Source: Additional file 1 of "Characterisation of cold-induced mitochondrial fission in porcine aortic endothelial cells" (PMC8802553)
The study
The authors keep cultured porcine aortic endothelial cells at low temperatures, as used in organ preservation, and examine their mitochondria, the proteins that control them and cell energy content, during cold incubation and after rewarming.

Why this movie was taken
It is the live-imaging part of the cold time course, which was otherwise followed in fixed cells at 4 °C. Untransfected primary cells were stained with MitoTracker Red, which labels mitochondria (shown in greyscale), and kept on the microscope at 8 °C, the lowest temperature technically possible for prolonged live imaging. The general cold protocol uses Krebs–Henseleit buffer with glucose and the iron chelator deferoxamine, added to prevent iron-dependent cold injury, under 5% CO2. Single panel, widefield fluorescence microscope; no drug treatment is mentioned for this movie. 18 images, one every 20 min, from 00:00 to 05:40 h (clock printed top left); light dose was kept low to limit phototoxicity. No scale bar is visible.

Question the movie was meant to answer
Does the appearance of mitochondria in living endothelial cells change during hours at 8 °C, and if so, how and when?

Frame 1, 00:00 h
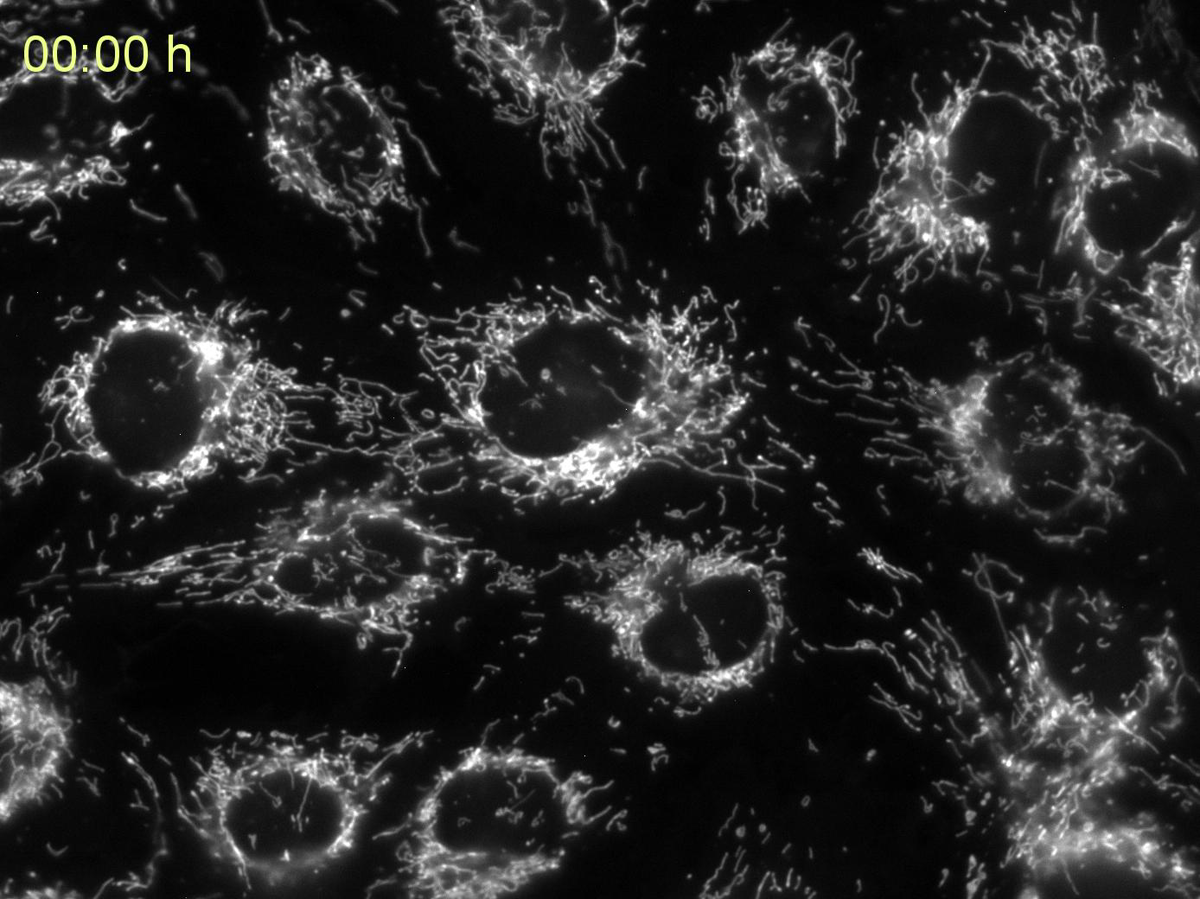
These are primary porcine aortic endothelial cells, in which each mitochondrial population is a balance between fusion, by the mitofusins on the outer membrane and OPA1 on the inner, and fission, by Drp1 rings that constrict the tubules. Motors carry the organelles along microtubules, so warm cells normally keep remodelling this network. Cooling slows respiration, ATP turnover, ion pumping and motor transport, and can depolymerise microtubules, but not all processes slow equally; the experiment asks whether that imbalance reshapes mitochondria over hours at 8 °C. If the buffer contains deferoxamine, as in the general protocol, iron-dependent injury should be largely suppressed.

At the start the cells hold a well-preserved, mostly tubular population. MitoTracker Red shows mitochondria packed densely around the unstained nuclei, with a few lying above or below them, while long, thin, often branched threads run out into the flat cytoplasm, some nearly parallel as if still aligned with cytoskeletal tracks. Short rods, dots and a few small rings are already present, so later fragments or rings must be judged against this baseline. The dye's loading depends on membrane potential, so the crisp staining suggests the mitochondria were energised when labelled, though it does not measure their present potential. One frame cannot show fusion, fission or movement.

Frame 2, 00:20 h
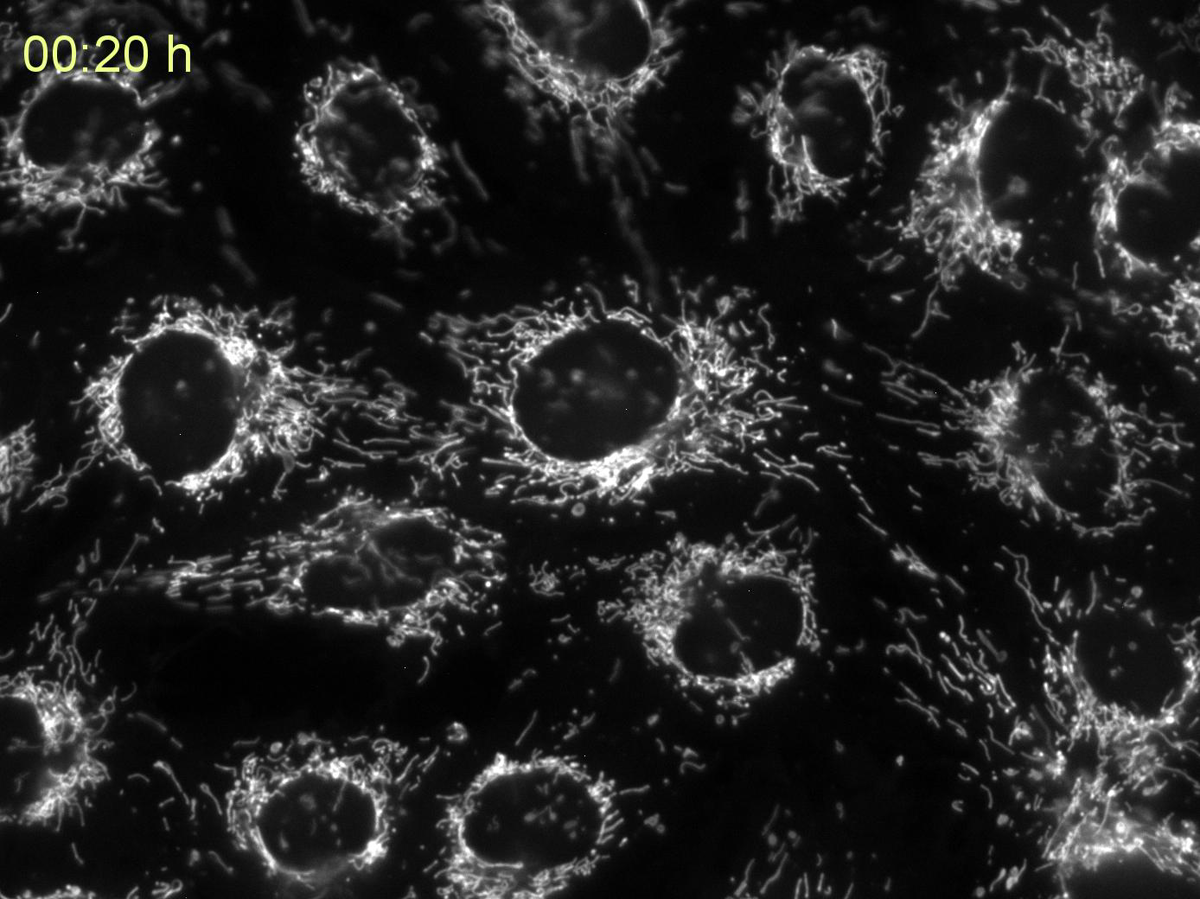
Mitochondria lying alone in the thin cytoplasm begin to shorten within the first 20 minutes, so the cold probably acts on tubule length early. Among these isolated ones, the mean length falls by roughly 15%, and fewer remain long. Between the two large neighbouring cells, some long winding and branched threads have also given way to shorter, more separate pieces. The elongated cell below them changes less: its process already held aligned rods among its longer threads at 00:00, and it keeps that alignment. The change is partial: many tubules persist, and a few near the lower cells have swollen, club-like ends.

Fusion slowing more than Drp1-driven scission is one plausible cause. However, the number of isolated pieces hardly rises, so tubules shortening along their own length would fit at least as well as division. The focal plane has shifted, blurring the mitochondria over the nuclei and some peripheral threads, although defocus alone does not readily explain the shortening of the sharply imaged ones. The perinuclear populations remain discrete and keep their layout, with no sign of cell collapse; brightness cannot be followed because each image is scaled separately.

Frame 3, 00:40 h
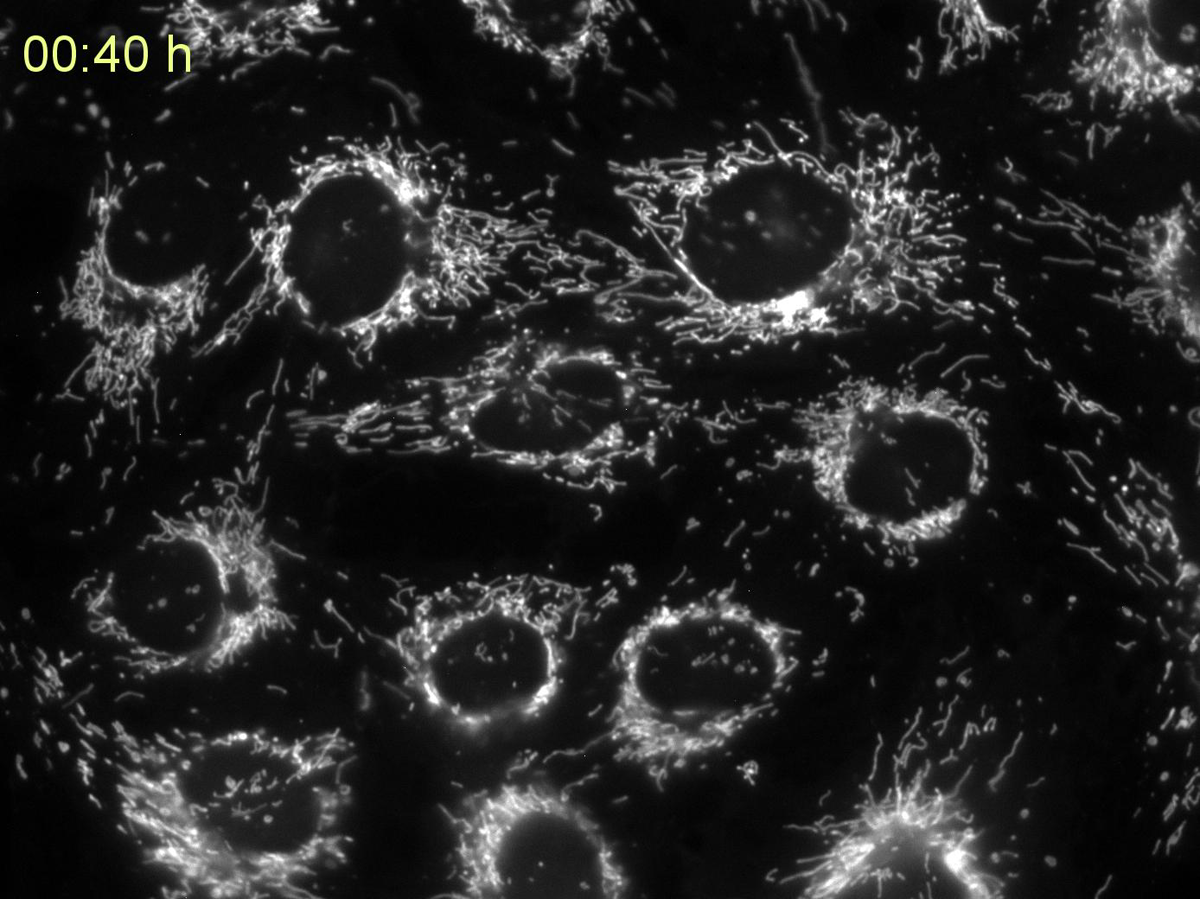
The mitochondria change only modestly over this interval, and much of the tubular population is holding on at 8 °C. The whole field has shifted, so I matched cells by their neighbours. The same nuclei keep their sizes and spacing, and the cells show no rounding or detachment.

Sharper focus shows winding threads still lying between the two large neighbouring cells, and fairly long parallel tubules in the elongated cell below. The early shortening is therefore not general, but it is not merely blur either: isolated mitochondria in the thin cytoplasm stay shorter than at 00:00 in this sharp image. Threads that first radiated from the central lower cell are now mostly short rods. Beside the nucleus of the larger neighbour, many mitochondria are short rods and dots, often in radial rows. That arrangement fits tubules dividing or shortening in place along their tracks, but no single scission can be followed at 20-minute spacing.

The response is thus local and slow after its first step, as might be expected with both fusion and fission slowed by cold. The dense bright patch under the larger cell's nucleus was there from the start and is now more compact, which probably reflects crowding rather than higher membrane potential.

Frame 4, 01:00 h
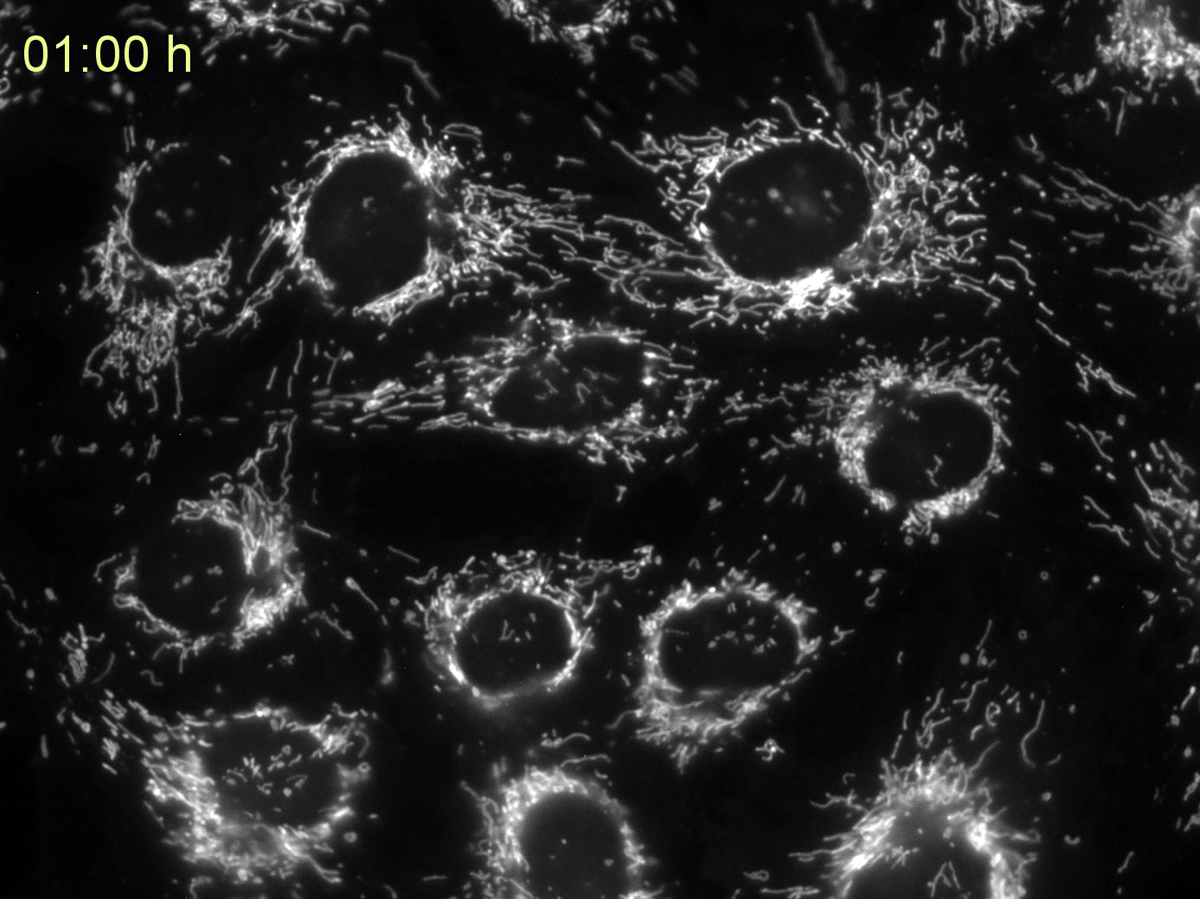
The mitochondria keep rearranging at 8 °C, and shortening creeps on among the isolated ones while the connected populations mostly hold. Mitochondria lying alone in the thin cytoplasm now average about three quarters of their starting length. Winding threads still run between the two large neighbouring cells, and the elongated cell below keeps its aligned tubules. In the process above the left lower cell, pieces seen at 00:40 now form long, winding, continuous threads. Local fusion or stretching could produce this, though end-to-end contact or refocusing could mimic it.

Movement is uneven. Over the elongated cell's nucleus, and over that of the left lower cell, mitochondria have changed position and shape, whereas the short rods over its right-hand neighbour's nucleus keep nearly the same pattern. Some isolated mitochondria remain recognisable. Motor transport is probably slowed rather than stopped, though passive drift and small focus changes could contribute.

The bright patch beneath the larger cell's nucleus persists, which favours crowding over a momentary focus effect. Staining stays discrete and the cells remain spread, so overt injury is not evident.

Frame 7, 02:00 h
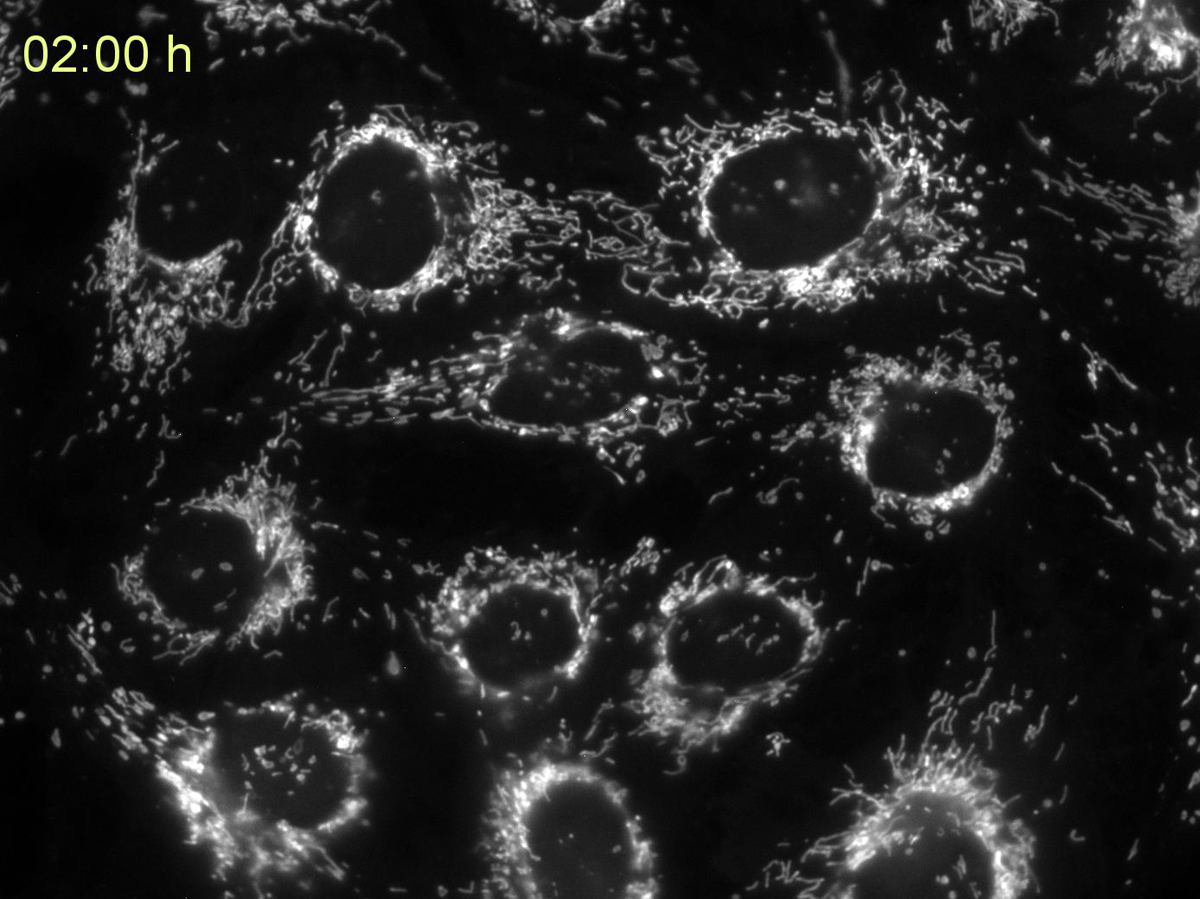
Over this hour the mitochondria begin to change shape across several cells: long, fairly straight tubules give way to shorter, curved or coiled ones, and some swell locally into bulbs. Between the two large neighbouring cells, the stretched threads become wavier and looped. Around the larger cell's nucleus and in the cell below and to its right, short curls, dots and small rings become more common than at baseline; rounded bodies rise from about 3% of isolated mitochondria at 00:00 to about 9%. In the process above the left lower cell, the long threads of 01:00 shorten, and from 01:20 one carries a bulb wider than the tubule.

Buckling and curling suggest lost tension along the tubules, perhaps because cold weakens microtubules or motor pull; in human endothelial cells at 4 °C, microtubules are poorly defined by 6 h (PMC6076979). Fission outpacing fusion could explain the short pieces. Bulbs and rings have another possible route: in uncoupled cells, tubules shorten and balloon into spheroids that look like rings, without fission (PMC5762872). Whether potential falls is not reported here. The elongated cell keeps its aligned rods, so the response is uneven. The cells stay spread, which argues against overt injury.

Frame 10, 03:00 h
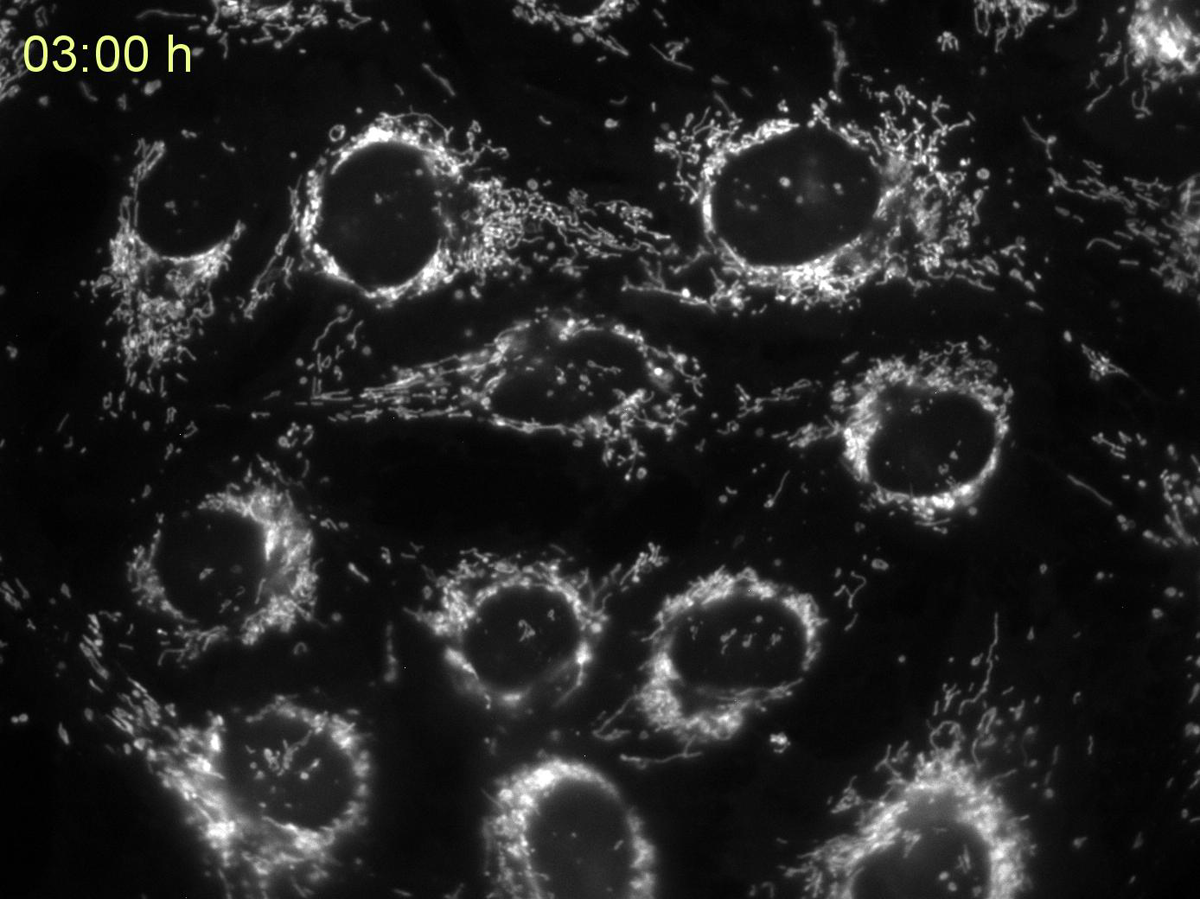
The mitochondria keep rearranging, and one threadlike population now visibly breaks up. In the process above the left lower cell, tubules still form a bulb-bearing chain at 02:20, but by 02:40 they have become separate spheres, with clear rims, and short pieces. The bulb seen earlier becomes one of these lasting spheres, so local swelling preceded the break. Scission beside the bulb fits, as does withdrawal of thin links into it.

Between the two large neighbouring cells, the threads first straighten and align by 02:20. By 03:00 they lie in a denser mass of short curls and loops towards the left cell, and the zone beside the larger cell is starting to thin. To the right of the larger cell's nucleus and at the lower right of the elongated cell, short curled pieces, dots and small rings are plentiful.

The elongated cell's tapering process differs: it still holds aligned threads, now thin and closely bundled, with some beads among them. Such surviving straight arrays, and continued relocation elsewhere, weaken the earlier suggestion of general microtubule loss; a local loss of tension or anchorage probably fits better. The cells stay spread, so overt cold injury is still not evident.

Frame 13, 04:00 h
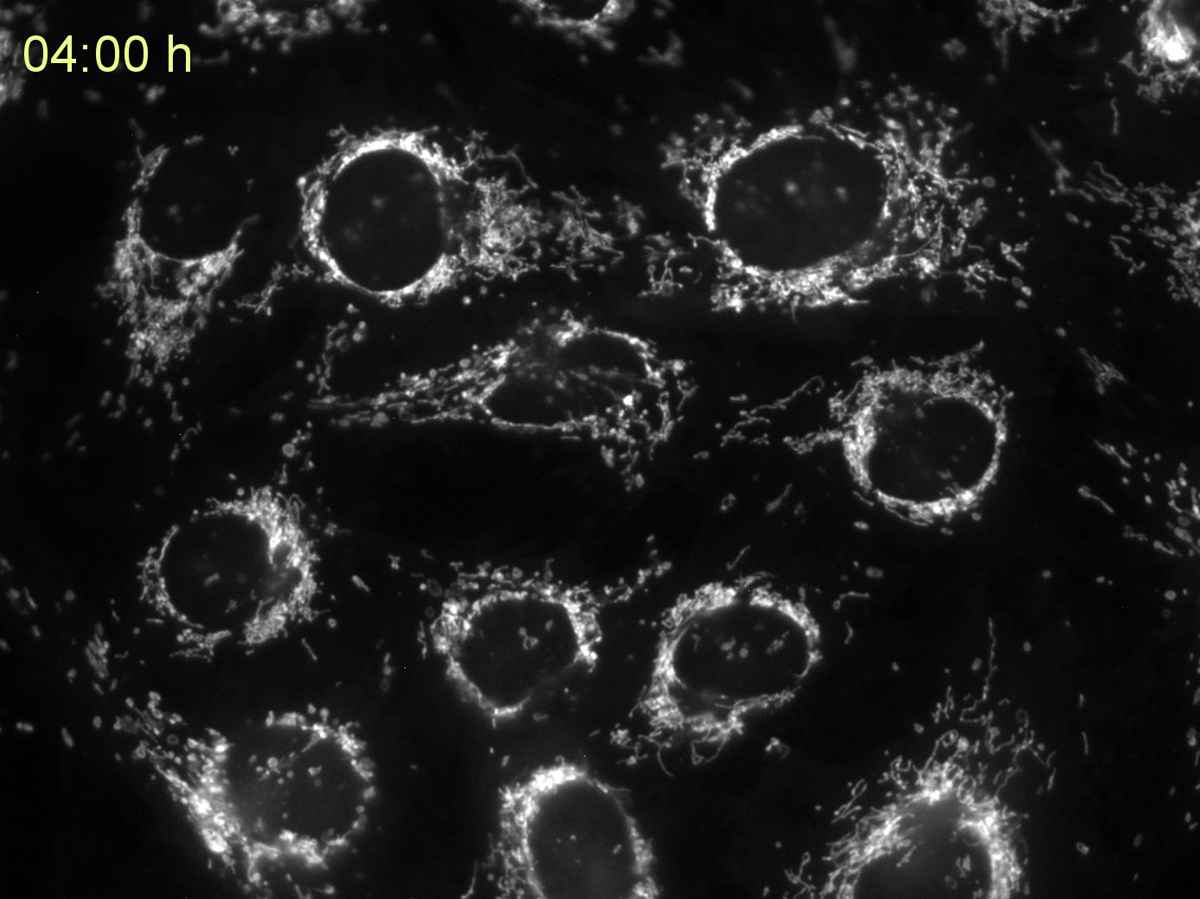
Fragmentation now reaches the elongated cell's tapering process. Its bundled threads look beaded by 03:20, round bodies stand among them by 03:40, and by 04:00 most are short pieces, beads and small hollow spheres, still roughly in line, with a few threads left towards the tip. The lowest left cell changes in the same way: its peripheral rods become a crowd of rounded bodies, many with hollow centres. In the process above the left lower cell, the largest sphere widens by about a third between 03:00 and 04:00. Rounding and swelling of existing mitochondria, alone or with scission, therefore explains this better than scission alone.

The straight threads at the lower left of the larger cell persist to 03:20, then by 03:40 give way to shorter pieces, which by 04:00 form a small curled cluster. The long strand at the left neighbour's outer edge becomes short, bent fragments, and the gap beside the larger cell goes on emptying. Remodelling also runs the other way: pieces left of the right-hand cell become longer, winding threads, by fusion, stretching or end-to-end contact.

Among the upper cells, peripheral thickening is partly blur. Spread cells still argue against overt injury.

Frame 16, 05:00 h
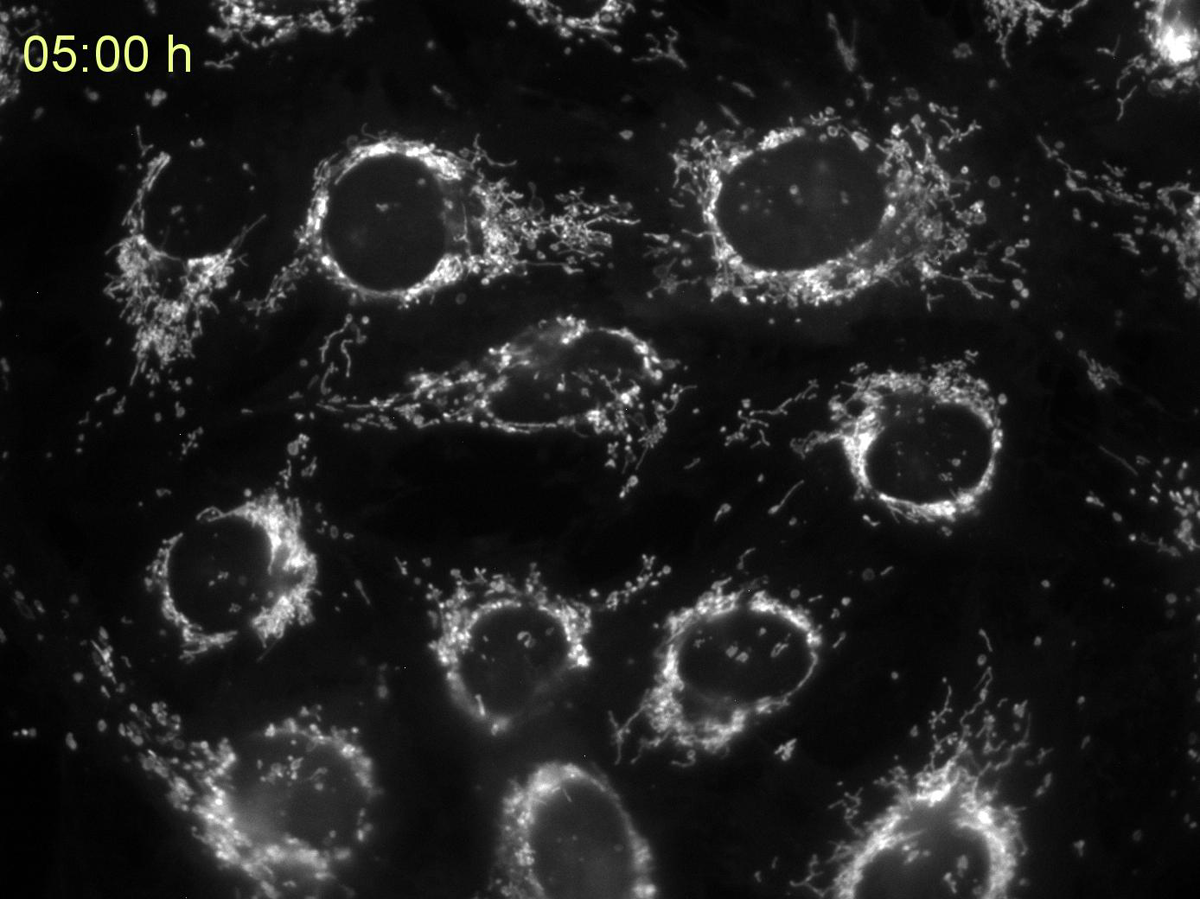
Rounded and fragmented mitochondria now dominate several regions, extending the change already under way at 04:00 rather than starting a new one. In the elongated cell's tapering process, the break-up persists: sharp focus at 05:00 shows short rods, beads and hollow spheres separated by gaps, still loosely in line, after blur at 04:20 and 04:40. The lowest left cell holds many spheres and rings, still well resolved at 04:20 and in places at 04:40. Division with too little fusion fits the gaps, while shortening and swelling of each piece would account for its rounded shape.

Small rings and dots also line the central lower cell's upper edge and its side arm, and hollow outlines surround the larger cell. Their crisp rims make a real change in shape likelier than blur; curled tubules, indented spheroids and mild swelling cannot be told apart at this resolution. The zone between the two large cells is now sparsest beside the larger one.

Remodelling has not stopped. The right-hand lower cell's winding tubules form a looped mesh by 04:40, then a smaller tuft by 05:00, while thin threads persist beside the upper left nucleus. The cells stay spread, so overt injury is still not evident.

